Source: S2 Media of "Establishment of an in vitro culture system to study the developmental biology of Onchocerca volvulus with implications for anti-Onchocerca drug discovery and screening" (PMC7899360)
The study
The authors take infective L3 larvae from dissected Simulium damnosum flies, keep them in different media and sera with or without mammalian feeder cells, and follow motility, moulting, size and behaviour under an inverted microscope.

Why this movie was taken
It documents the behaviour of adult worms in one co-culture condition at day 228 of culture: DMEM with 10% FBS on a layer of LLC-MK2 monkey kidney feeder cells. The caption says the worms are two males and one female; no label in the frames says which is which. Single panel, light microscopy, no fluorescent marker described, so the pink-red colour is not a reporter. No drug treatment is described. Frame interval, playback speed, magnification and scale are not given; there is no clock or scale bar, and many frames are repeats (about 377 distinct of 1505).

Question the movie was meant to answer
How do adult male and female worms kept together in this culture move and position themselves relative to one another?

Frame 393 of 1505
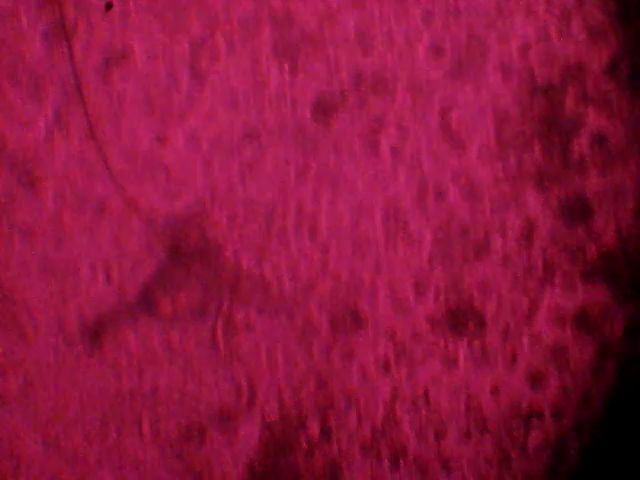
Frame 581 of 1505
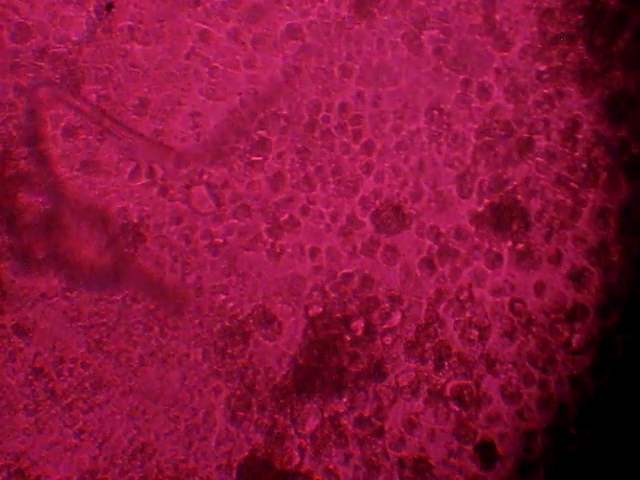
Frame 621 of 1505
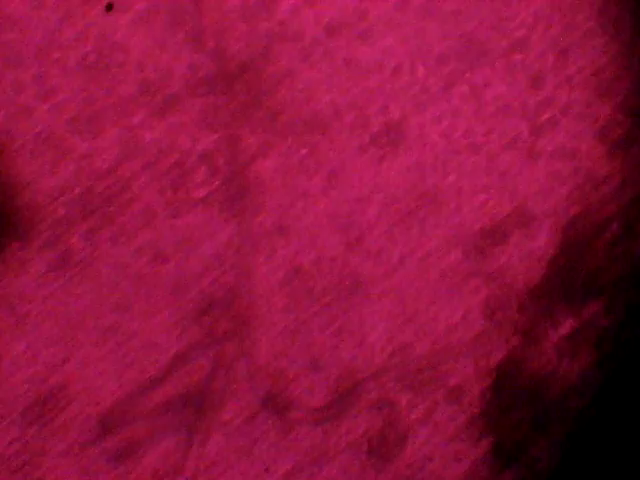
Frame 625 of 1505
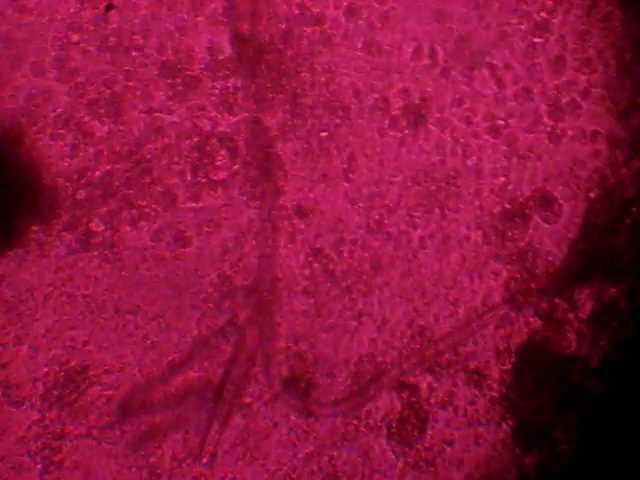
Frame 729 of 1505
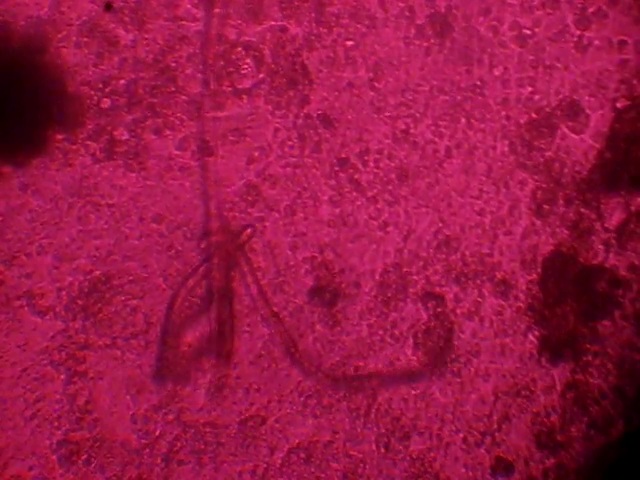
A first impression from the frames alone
The knot stays on the narrow part of the widest worm stretch, beyond a repeated width or contrast step. Seen: in 258 and 301 a broad, dark stretch gives way fairly abruptly to a thin, double-lined stretch before the knot. Similar changes occur near the knot in 981-1032 and 1333-1376. Whenever the knot is in view it lies on the thin side; it is never seen on the broad part. Notes: views along the body suggest, but do not prove in a single frame, that the broad stretch ends in a free blunt tip. Known: in Onchocerca females the vulva lies near the anterior end, and females are wider than males. Inference: the step may be an anatomical boundary (for example, where the reproductive tract begins), and the others may gather near one end of a female. A focus change, the end of a second worm lying alongside, or chance tangling would look similar.

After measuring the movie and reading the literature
Males cling beyond a thin "neck" of female
In two recordings that probably show the same female river-blindness worm, the tangle with her mates sits near one end, beyond a body stretch about half as wide as the rest; the authors already report attachment near the genital opening, but do not mention the thin stretch.

What could not be tested comes first. The vulva cannot be seen in this movie, no label gives the sexes, and no image shows this female before or after attachment. Who is who comes from the paper, and the cause of the thin stretch is untested.

Male filarial worms must reach the female's genital opening, which lies toward her front. The first reader saw the tangle always on the thin side of a width step and guessed that partners gather at one end of a female. In 8 of 8 straightened frames showing knot and step together the knot is on the thin side, but they come from two passages of one attachment.

The width difference is real, its abruptness less so. The broad part measures 24-26 px in 5 of 5 frames; the thin part 12-13 px in 6 of 9 by automatic peak picking, with three failures that I read by eye as 11-13. Three frames show both parts together; only 1363 passes automatically on both sides, 26 against 12. Against a fixed landmark: dark edges in 1318 and 1375 do not match the shoulder, a cell clump overlaps the shoulder in 250-346, and step-to-knot distance grew from about 150 to 210 px at steady neck width.

S1, day 214, with one male, has the same layout by eye. Border lines readable in 4 of 6 frames give about twofold, but a threshold width agreed in 5 of 6, barely in two, and reversed in one. S3 hides its worms and tests nothing.

The paper already states the location: one, then two males on the vulva region of the same female. Fig 6 labels the attachment and shows the thinner stretch without comment, although its taper is gradual and about 1.7-fold by eye. Since the neck lies behind the vulva region, a simple start of the reproductive tract is less likely; Fig 9B shows the ovijector and uteri close behind the vulva with no twofold step.

What is left as new is a width measurement in what is probably one animal. Two other females shown by the authors have little or no neck, but differ in age and preservation, so attachment as cause is only conceivable; individual shape or contraction is likelier (inference). The nearest other paper opened, on Onchocerca fasciata, does not bear on it in the passages read, and searches were empty. Figs 1-5, 10, 11, Table 1 and the model PDFs were not opened. Several females filmed before, during and after attachment, with focal stacks, would decide it.

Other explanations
1. Focus or video artefact. For: blurred broad part in 250-301; horizontal dark edges in 1318 and 1375 that do not match the shoulder. Against: sharp outlines of both stretches in 991 and 1363, and S1 by eye. About 5% for the width difference, much likelier for the abruptness of the dark edge in 1318 and 1375.

2. A second worm alongside that ends at the step. For: one-sided shoulder, parallel inner lines. Against: S1 shows the layout with only one male, seen in the coil. About 7%.

3. Start of the reproductive tract. For: darker and broader behind. Against: Fig 9B has vulva, ovijector and uteri close together without a twofold width change; in Fig 6 the neck lies behind the vulva region. Not tested in S2. About 20%.

4. Stretching by pulling. For: step-to-knot distance rose about 40% in 250-346. Against: no measurable thinning of the neck. Knot sliding or tilt would look the same.

5. Chance tangling. Against: same end at days 212, 214 and 228. For: probably one female and one continuous attachment, so the dates are not independent. About 10% on the pixels alone.

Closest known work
PMC7899360 (source; opened) is the nearest: same worms and condition, one then two males on the vulva region. Left as new: only a width measurement of an unmentioned thin stretch in one female.

PMC7218593 (Onchocerca fasciata SEM; opened, passages only): adult morphology of a relative; the passages returned describe no such neck and no mating.

PMC7255866 (C. elegans copulation mutants; abstract only): males search along the mate and stop at the vulva; same general rule, different species.

Six searches showed no other title or opening on filarial mating in culture or a constriction in attached females. Older Onchocerca morphology is largely outside this collection, so absence is weak evidence.

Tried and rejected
Two automatic width tracers (S1; S2) jumped onto background cells (about 3-16 px and 4-37 px) and showed no clean step; discarded as failed instruments. The 40%-depth width in S1 often caught one border only and reversed in frame 961. Peak picking failed in 3 of 9 neck frames and both front-piece frames. By-eye border readings were not blinded. A stretch test (length against width) was dropped because length varies with tilt and knot shape. S3 was rejected as a control. No micrometre values are given for S2, which has no scale.

